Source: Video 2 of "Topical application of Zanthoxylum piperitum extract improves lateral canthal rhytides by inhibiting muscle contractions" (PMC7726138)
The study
The authors look for non-invasive cosmetic ingredients that might act on expression wrinkles through mechanisms like those of botulinum toxin. They set up muscle contraction assays in co-cultured cells and in C. elegans, and use them to test candidate compounds.

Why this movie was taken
It is the treated example for the cell assay; Supplementary Video 1 is the control. Mouse C2C12 myoblasts were differentiated for 6 days, then co-cultured with rat PC12 cells for 4 days. The cells here were treated with acetyl hexapeptide-8, a peptide with a short SNAP-25 sequence; the dose in this movie is not stated (100 ppm is given for the related cell experiment). In the assay, cells receive electric pulses (20 V, 20 ms, 1 Hz) for 30 min and contractions are counted by eye for 30 s under a microscope. Whether pulses were on during this clip is not stated. Single transmitted-light view, no fluorescent marker described, black side borders. No clock, frame interval or scale bar is given.

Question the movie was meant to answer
Do the differentiated muscle cells contract in the presence of acetyl hexapeptide-8, and if so which cells and how often?

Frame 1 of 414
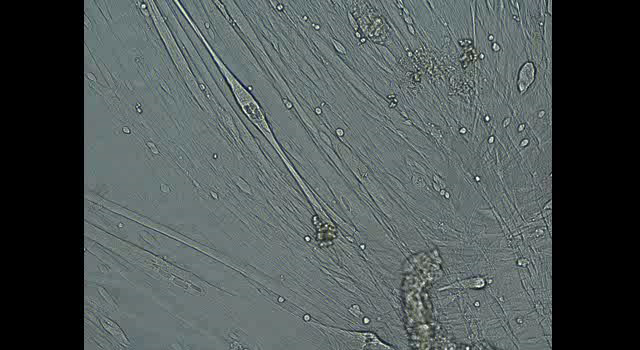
This culture pairs muscle with a possible source of transmitter. C2C12 myoblasts fuse into multinucleate myotubes, which shorten when membrane depolarization releases calcium from the sarcoplasmic reticulum and myosin pulls on actin in the sarcomeres. PC12 cells are known to store catecholamines and some acetylcholine, and they release them when SNAP-25, syntaxin and synaptobrevin assemble into the SNARE complex that fuses vesicles with the plasma membrane. Acetyl hexapeptide-8 copies a short stretch of SNAP-25 and is proposed to compete for a place in that complex, so less transmitter would reach the muscle. It is not expected to block the contractile machinery itself, and electric pulses can also depolarize myotubes directly, so contraction could persist without PC12 input.

The muscle layer is well differentiated, with long, thin cells lying mostly parallel, as fusing myotubes usually do. One prominent cell has a swollen middle, probably holding its nuclei, and long tapering arms, one of which reaches a cluster of small round bodies. That cluster and the larger granular masses could be PC12 cells, but dying cells or debris are also possible without a marker. Contact alone does not show a working synapse, and one still frame cannot show whether any myotube is contracting; this is the reference position for judging shortening.

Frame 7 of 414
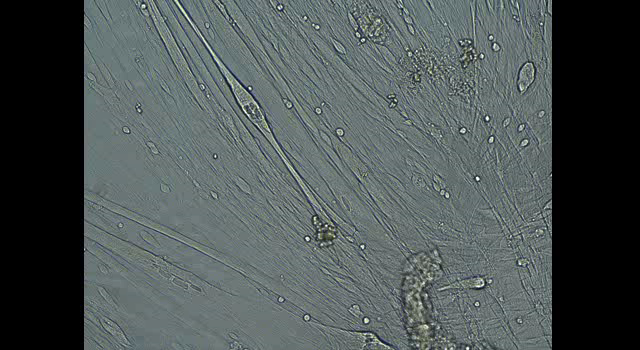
One myotube twitches. The myotube that carries the row of round cells, next to the spindle-shaped cell, shortens within a single frame step at about frame 5 and is still shortened at frame 7. Its edges and its round cells are drawn sideways, away from the spindle-shaped cell, and slightly along the fibre. The excursion is tiny, roughly one percent of the width of the spindle cell's swollen middle, so it is hard to see by comparing stills. The spindle-shaped cell itself does not join in, and the rest of the layer holds still.

A jump this abrupt, confined to one fibre, is what a membrane depolarization followed by sarcoplasmic calcium release should produce. At least one cell therefore has working sarcomeres and excitation-contraction coupling with acetyl hexapeptide-8 present. What triggered it, an electric pulse, transmitter from PC12 cells or the myotube's own excitability, cannot be told from one beat. The crisper texture across the layer is video compression settling and is not part of the twitch.

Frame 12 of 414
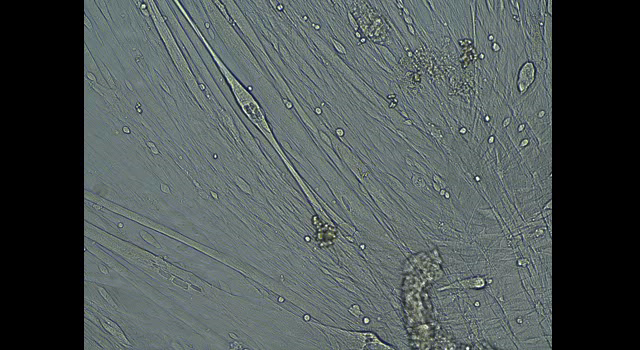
A second contractile unit fires as the first relaxes. The myotube with the round cells lengthens back to rest by frame 12. From frame 9 to 11 the strip along the spindle-shaped cell jumps sideways toward that neighbour, then returns by frame 12. The spindle cell, its small flank body and the cluster at its end all move, the cluster being tugged toward the spindle's middle, so the pull is transmitted through the attached bodies.

The two strips beat about four frames apart, so one event does not drive both at the same instant. Fast shortening with complete recoil is what a single calcium transient followed by reuptake into the sarcoplasmic reticulum would give; sustained contracture would not recoil. The contact with the cluster could be a synapse or only an adhesion, since being dragged shows mechanical attachment and nothing about transmitter.

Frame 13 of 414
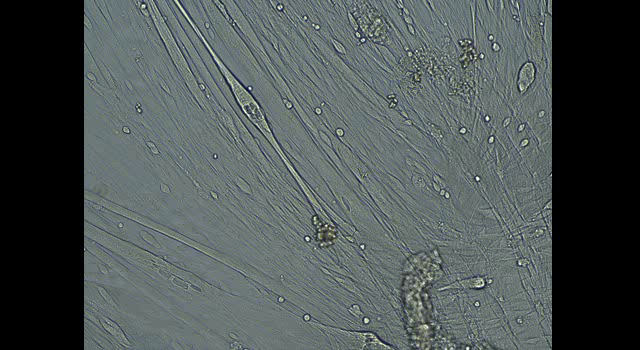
Both beating strips are at rest in this single step. The spindle-shaped cell with its cluster and the neighbouring myotube with its round cells have recoiled from their first twitches, and neither starts a new one. The slight change in fine texture over the whole layer is video compression and does not follow any fibre's axis, as a twitch would.

This is the pause between beats, when calcium has presumably been pumped back into the sarcoplasmic reticulum and few cross-bridges pull. The full return to resting position shows that the shortening was elastic and reversible. A rest of one step says nothing for or against acetyl hexapeptide-8.

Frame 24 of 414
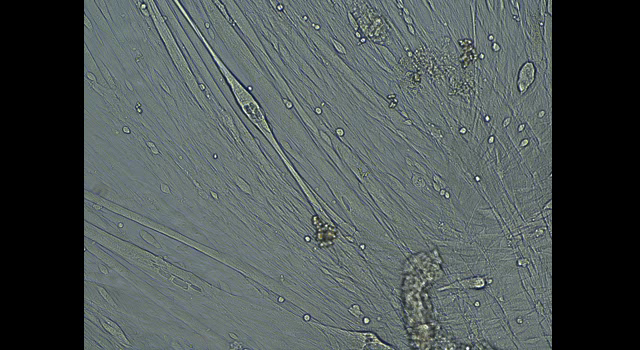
The two strips keep twitching, each on its own schedule. The myotube with the round cells shortens again at about frames 15 and 24, and the strip along the spindle-shaped cell shortens once, at about frame 19, with a full return to rest after the first two of these beats. Frame 24 catches the round-cell myotube just as its new twitch begins.

Repeats this regular show that the first movements were not chance jolts. The round-cell myotube beats about every nine to ten frames and the spindle strip about every ten, and neither matches the twelve-frame refresh of the video compression. Because the twitches alternate, a single pulse reaching the whole dish does not fire both together. Each myotube may be following its own membrane rhythm, though local transmitter or unequal excitability could also set the timing. Acetyl hexapeptide-8 has not abolished contraction in these cells.

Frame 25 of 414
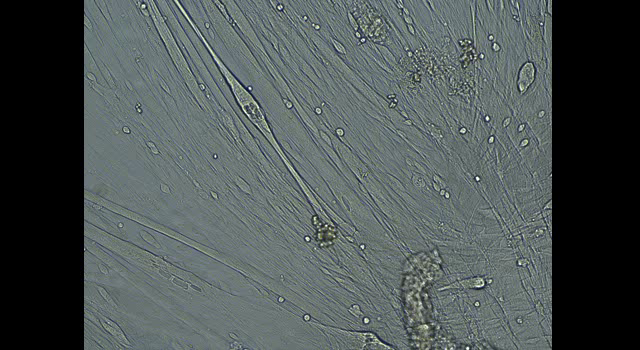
The myotube with the round cells is held near the peak of its twitch in this step. It shortened one frame earlier and has not yet recoiled, while the strip along the spindle-shaped cell is at rest. In its earlier beats the shortened state lasted about three frames, so this is the plateau of one contraction, when calcium is presumably still raised and cross-bridges still pull.

The wider redrawing of fine texture over the layer in the same step is compression, as at frame 13, and is not a beat of the whole culture. One muscle cell contracts while the one beside it rests, so neither firing nor relaxation is shared between them at this moment.

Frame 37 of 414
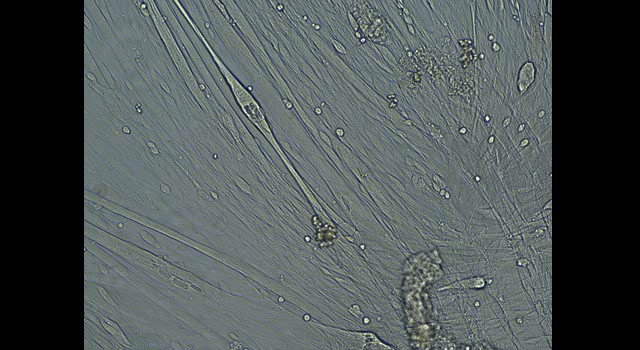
Both strips twitch once more and relax. The spindle strip shortens at about frame 30 and the myotube with the round cells at about frame 33; by frame 37 both have recoiled to their resting positions. The round-cell myotube has now beaten four times and the spindle strip three, the former at slightly shorter intervals.

The lag between them has shortened from about four or five frames to about three, so the two rhythms are sliding past each other. A shared pacemaker, such as an effective pulse train, should hold the lag fixed. Two separately excitable myotubes, each depolarizing when its own membrane reaches threshold, would drift like this. Transmitter released locally onto each cell at different rates could do the same, so the drift does not identify the trigger. The broad myotube on the opposite side of the layer and the large granular mass do not take part.

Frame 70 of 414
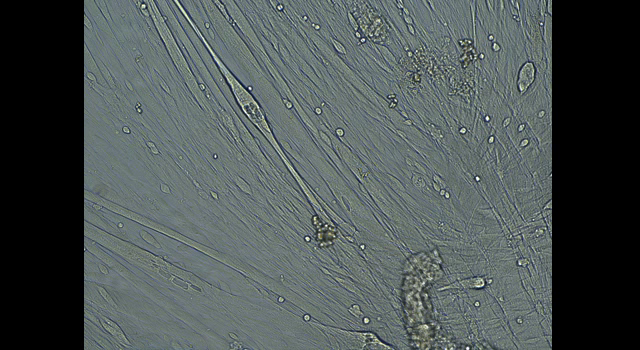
The two strips beat steadily and drift into step. The spindle strip twitches at about frames 40, 51 and 63, and the myotube with the round cells at about 42, 52 and 63, so the third pair is simultaneous. Each contraction rises within about one frame, holds for roughly three and recoils over the next few; both are relaxed by frame 70.

Within the round-cell myotube the two ends are drawn toward each other, as a shortening fibre should do. In the spindle strip the largest movement lies in a flat, faint myotube along the spindle cell's flank, on the side away from the small flank body. The spindle cell itself mostly shifts sideways as a whole, so it is probably carried by that partner, although weak contraction of its own is not excluded. Meeting in step for one beat after earlier lags looks like two independent rhythms coinciding.

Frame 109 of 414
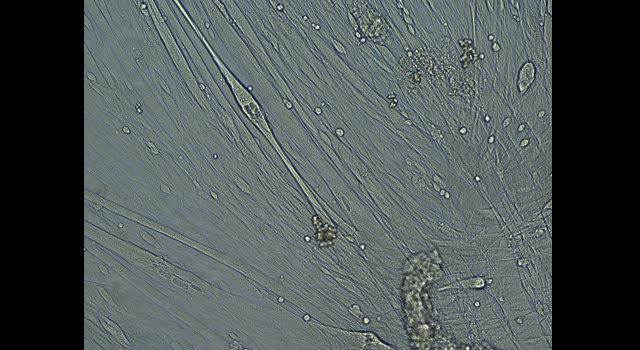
Contraction continues in the same two strips and nowhere else. The spindle strip twitches at about frames 75, 86, 98 and 108 and the myotube with the round cells at about 73, 83, 94 and 103. After meeting in step at frame 63 the round-cell myotube pulls ahead, by two, three, four and then five frames. At frame 109 the spindle strip is shortened while its neighbour rests.

This steady slippage, with intervals near eleven frames in one strip and ten in the other, means they are not both following a common 1 Hz pulse. In other C2C12 cultures, effective 1 Hz pulses make most myotubes contract in time with the stimulus, and a few contract spontaneously without any (PMC3534077). The independent beats here resemble the spontaneous kind, so pulses are probably off or below threshold. The broad myotubes on the opposite side stay still, so contractile ability is uneven across the layer.

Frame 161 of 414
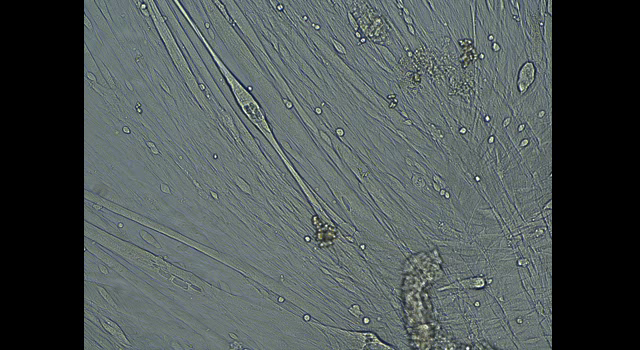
Both strips go on twitching without slowing. The spindle strip contracts at about frames 119, 129, 139 and 151 and the myotube with the round cells at about 111, 121, 131, 140, 150 and 161. The faster myotube gains on the slower one until they fire almost together at 139-140 and 150-151, then moves ahead again. At frame 161 it has just shortened while the spindle strip rests.

The pull of the spindle strip reaches the round-bodied cluster, which is tugged toward the spindle's middle at each beat and springs back. The cluster is therefore mechanically tied to the contracting strip. That makes it a useful reporter of tension but not evidence of a synapse, since a dead cell or debris stuck there would be dragged as well. Passing through near-synchrony without locking suggests that the two myotubes are not strongly coupled to each other electrically.

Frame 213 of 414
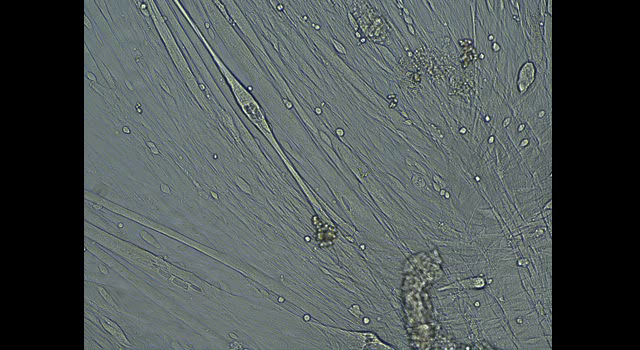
Rhythmic contraction holds up through this stretch. The spindle strip twitches at about frames 163, 173, 185, 197 and 207 and the myotube with the round cells at about 171, 180, 191, 201 and 210. At frame 213 the round-cell myotube is just finishing its recoil and the spindle strip has already returned to rest.

The strips have now beaten about 19 and 22 times, with no lengthening of the intervals or weakening of the stroke that fatigue would bring, and no slow tightening. Calcium handling therefore appears to recover fully between beats, although calcium is not measured. If transmitter from PC12 cells drives these beats, acetyl hexapeptide-8 has not stopped it in the record so far; if the myotubes pace themselves, the peptide's proposed target lies outside the process on show.

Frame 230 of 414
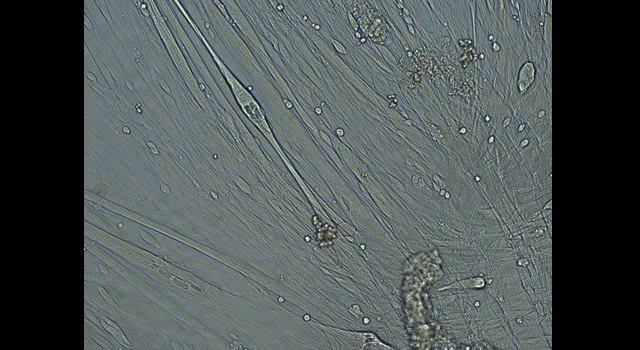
The two strips contract almost together, twice. The spindle strip starts at about frame 219 and the myotube with the round cells at 220; both relax, and both shorten again at frame 230, where they are near the peak of a shared twitch. The spindle cell and the round cells on its neighbour are pulled in the same sideways direction.

Seen alone, this would look like one stimulus firing both cells. The earlier record argues otherwise, because the same strips have twitched at every possible offset. The meeting is the expected result of a rhythm of about ten frames overtaking one of about eleven, although brief mutual influence when they fire together cannot be excluded.

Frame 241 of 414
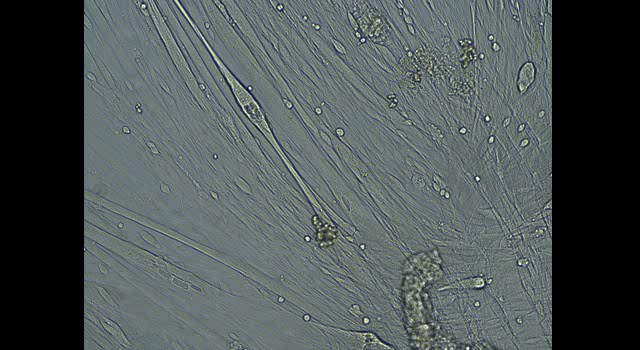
Both strips recoil from their shared twitch and then fire again nearly together. They are relaxed by about frame 233, rest for several frames, and shorten again at about frame 240 in the myotube with the round cells and 241 in the spindle strip, so frame 241 shows both contracted. The order is now reversed from the pair at 219-220, because the faster myotube has just overtaken the slower one.

The broad myotube on the other side of the layer, with its row of box-like bodies, stays still while these two beat. It has fused and spread, but that does not guarantee sarcomeres or coupled calcium release; other C2C12 work finds that many myotubes stay weakly contractile under ordinary culture (PMC4650824). The sharper texture here is the compression refresh.

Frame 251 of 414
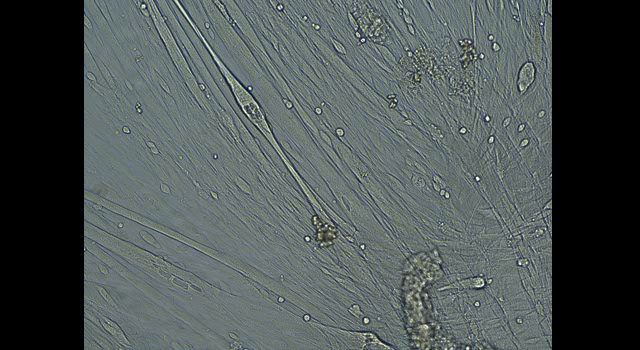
The strips relax together and then separate. Both recoil over the first few frames, and the myotube with the round cells twitches again at about frame 250 and is at its peak at 251, while the strip along the spindle-shaped cell is still resting.

After about three nearly shared beats the faster myotube is ahead again by a few frames. Firing together did not reset either rhythm, which fits separate triggers in the two cells and little electrical coupling between them. Acetyl hexapeptide-8 acting on transmitter release would not by itself explain the mismatch, but unequal transmitter input to each myotube remains possible.

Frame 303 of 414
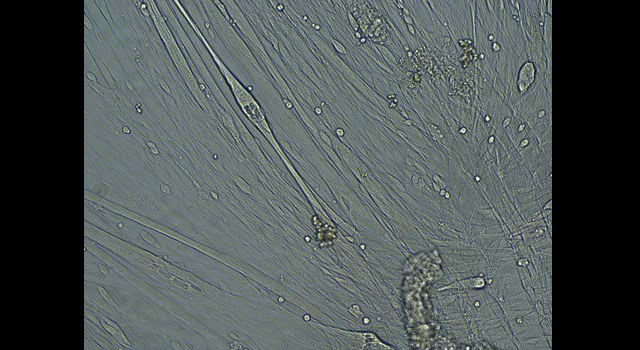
Both strips keep their own beat. The spindle strip twitches at about frames 253, 265, 276, 287 and 298 and the myotube with the round cells at about 261, 271, 280, 290 and 300. The lag changes from eight frames to two over these five pairs as the faster rhythm catches up again. By frame 303 the spindle strip is relaxed and its neighbour is almost so.

About 27 and 31 beats have now passed with steady strength. At neuromuscular synapses, spontaneous release of single vesicles usually depolarizes muscle too little to make it contract, so beats this regular are more easily explained by repeated action potentials in each myotube than by random PC12 release. That is still an inference, since neither membrane voltage nor transmitter is measured here.

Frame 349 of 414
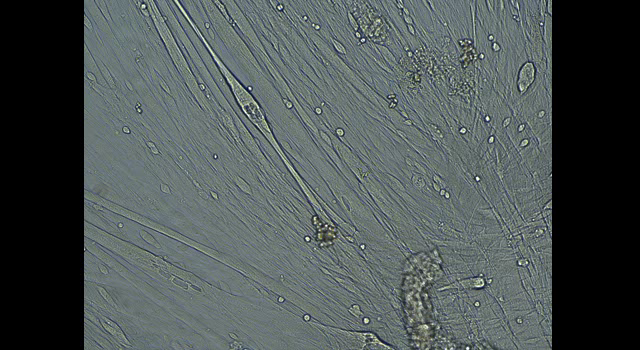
The two strips meet once more and drift apart. The spindle strip twitches at about frames 309, 321, 332 and 342 and the myotube with the round cells at about 310, 320, 330, 339 and 348. They start one frame apart at 309-310, and by the last pair the round-cell myotube leads by about three frames. At frame 349 it is at the peak of a twitch while the spindle strip rests.

The long cells stay spread, attached and smooth-edged through all these strokes, without the blebbing or retraction common in dying cells. Sustained beating is better evidence of viability than outline alone: the beating myotubes must still have enough ATP to detach cross-bridges and to return calcium to its store. Acetyl hexapeptide-8 has therefore not poisoned contraction in them. The still myotubes elsewhere could be immature or unstimulated.

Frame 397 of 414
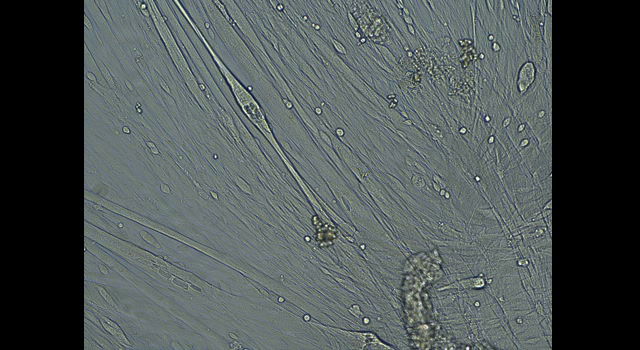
Both strips still beat near the end of the record. The spindle strip twitches at about frames 353, 365, 375 and 386 and the myotube with the round cells at about 358, 368, 378, 387 and 397. Frame 397 catches the round-cell myotube beginning to shorten while the spindle strip is relaxed, just before its own next beat would be due. The round-bodied cluster at the spindle's end is still tugged at each spindle-strip beat.

The rates have not fallen, so muscle fatigue or exhausted transmitter stores are not evident. Elsewhere the layer stays still, which limits contraction to two narrow strips of fibres. Few active myotubes could mean that acetyl hexapeptide-8 has silenced others, or that only these two are mature enough to fire; this field alone cannot tell these apart.

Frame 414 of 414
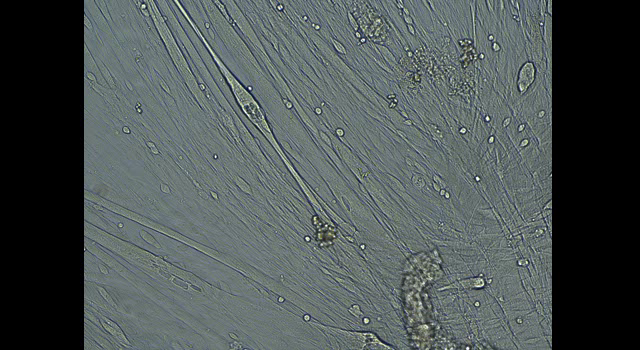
The myotubes end the record still beating, though the last frame falls in a pause. The spindle strip twitches at about frames 398 and 410 and the myotube with the round cells finishes the beat begun at 397 and twitches again at about 408; both have recoiled by frame 414.

Over the whole clip the spindle strip has contracted about 37 times and its neighbour about 42, at mean intervals of about 11.1 and 9.8 frames. Muscle cells therefore do contract in the presence of acetyl hexapeptide-8, weakly, regularly and in only two strips. Their rhythms slide through all relative timings, which argues against a common pulse and favours self-paced myotubes or separate local inputs. The beats do not show whether SNARE-dependent release is reduced. Blocking the acetylcholine receptors or the sodium channels in this same field would show whether transmitter or the muscle's own action potentials sustain the rhythm.

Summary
In this co-culture, C2C12 myotubes contract when depolarization releases calcium from the sarcoplasmic reticulum and myosin pulls on actin. PC12 cells may supply transmitter through SNARE-dependent vesicle fusion, the step acetyl hexapeptide-8 is proposed to weaken by competing with SNAP-25 (PMC12193160). Electric pulses could bypass that step by depolarizing the muscle directly.

Two neighbouring strips of muscle twitch rhythmically throughout frames 1–414. One includes the spindle-shaped cell, a flat myotube along its flank and the round-bodied cluster at its end; it beats about 37 times, every 11.1 frames on average. The other is the next myotube, which carries a row of round cells; it beats about 42 times, every 9.8 frames. Each twitch rises in about one frame, lasts about three and recoils fully. The excursions are only one to two percent of the width of the spindle's middle, so they are easily missed in stills. Stroke and rate do not decline. The broad myotubes on the opposite side and the large granular mass do not beat. Changes in fine texture every twelve frames come from compression.

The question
Yes: muscle cells contract with acetyl hexapeptide-8 present, in two strips, at about 9 and 10 beats per 100 frames. The frame interval is not given, so these are not rates per second. The strips are alternately out of step (frames 9–33), together (63, 230) and apart again (250–251), with no preferred timing, so both cannot be following one pulse train. Effective 1 Hz pulses synchronize C2C12 myotubes in other work, where a few also contract spontaneously (PMC3534077). Self-paced beating, with pulses off or below threshold, is the likelier reading.

The control clip, Supplementary Video 1, shows wider and stronger contraction: several myotubes move together about every 5.4 frames, a further fibre beats about every 10, and its largest excursions are about twice those here. That direction fits reduced contraction, and a review quotes 26% inhibition at 100 ppm in such a co-culture test (PMC12193160). However, these are single fields with different cells, and equal frame rates are not documented, so the pair cannot prove that the peptide caused the difference or that transmitter release fell.

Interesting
First, two adjacent myotubes keep separate rhythms and pass through synchrony without locking (frames 219–251). They are probably not strongly coupled electrically and have separate triggers. Confidence in the independence is high; the trigger is unknown. Calcium or voltage imaging with acetylcholine receptor block, then tetrodotoxin, would separate local transmitter from self-pacing.

Second, the spindle-shaped cell, the most conspicuous one, may be largely a passenger. It shifts sideways almost as one piece, while the flat myotube along its flank moves two to three times as far, and the cluster is tugged each time. Confidence is moderate. Calcium imaging and α-actinin staining would show which cell contracts; synaptophysin staining would show whether the cluster is PC12 cells or only attached debris.

Third, a broad, flat myotube with a row of box-like bodies stays still throughout. The bodies could be aligned nuclei, as in maturing myotubes, or vacuoles, which might indicate stress. Their presence is fairly certain; their identity is not. DNA and membrane dyes would distinguish them, and direct stimulation or caffeine would show whether this quiet myotube can contract at all.

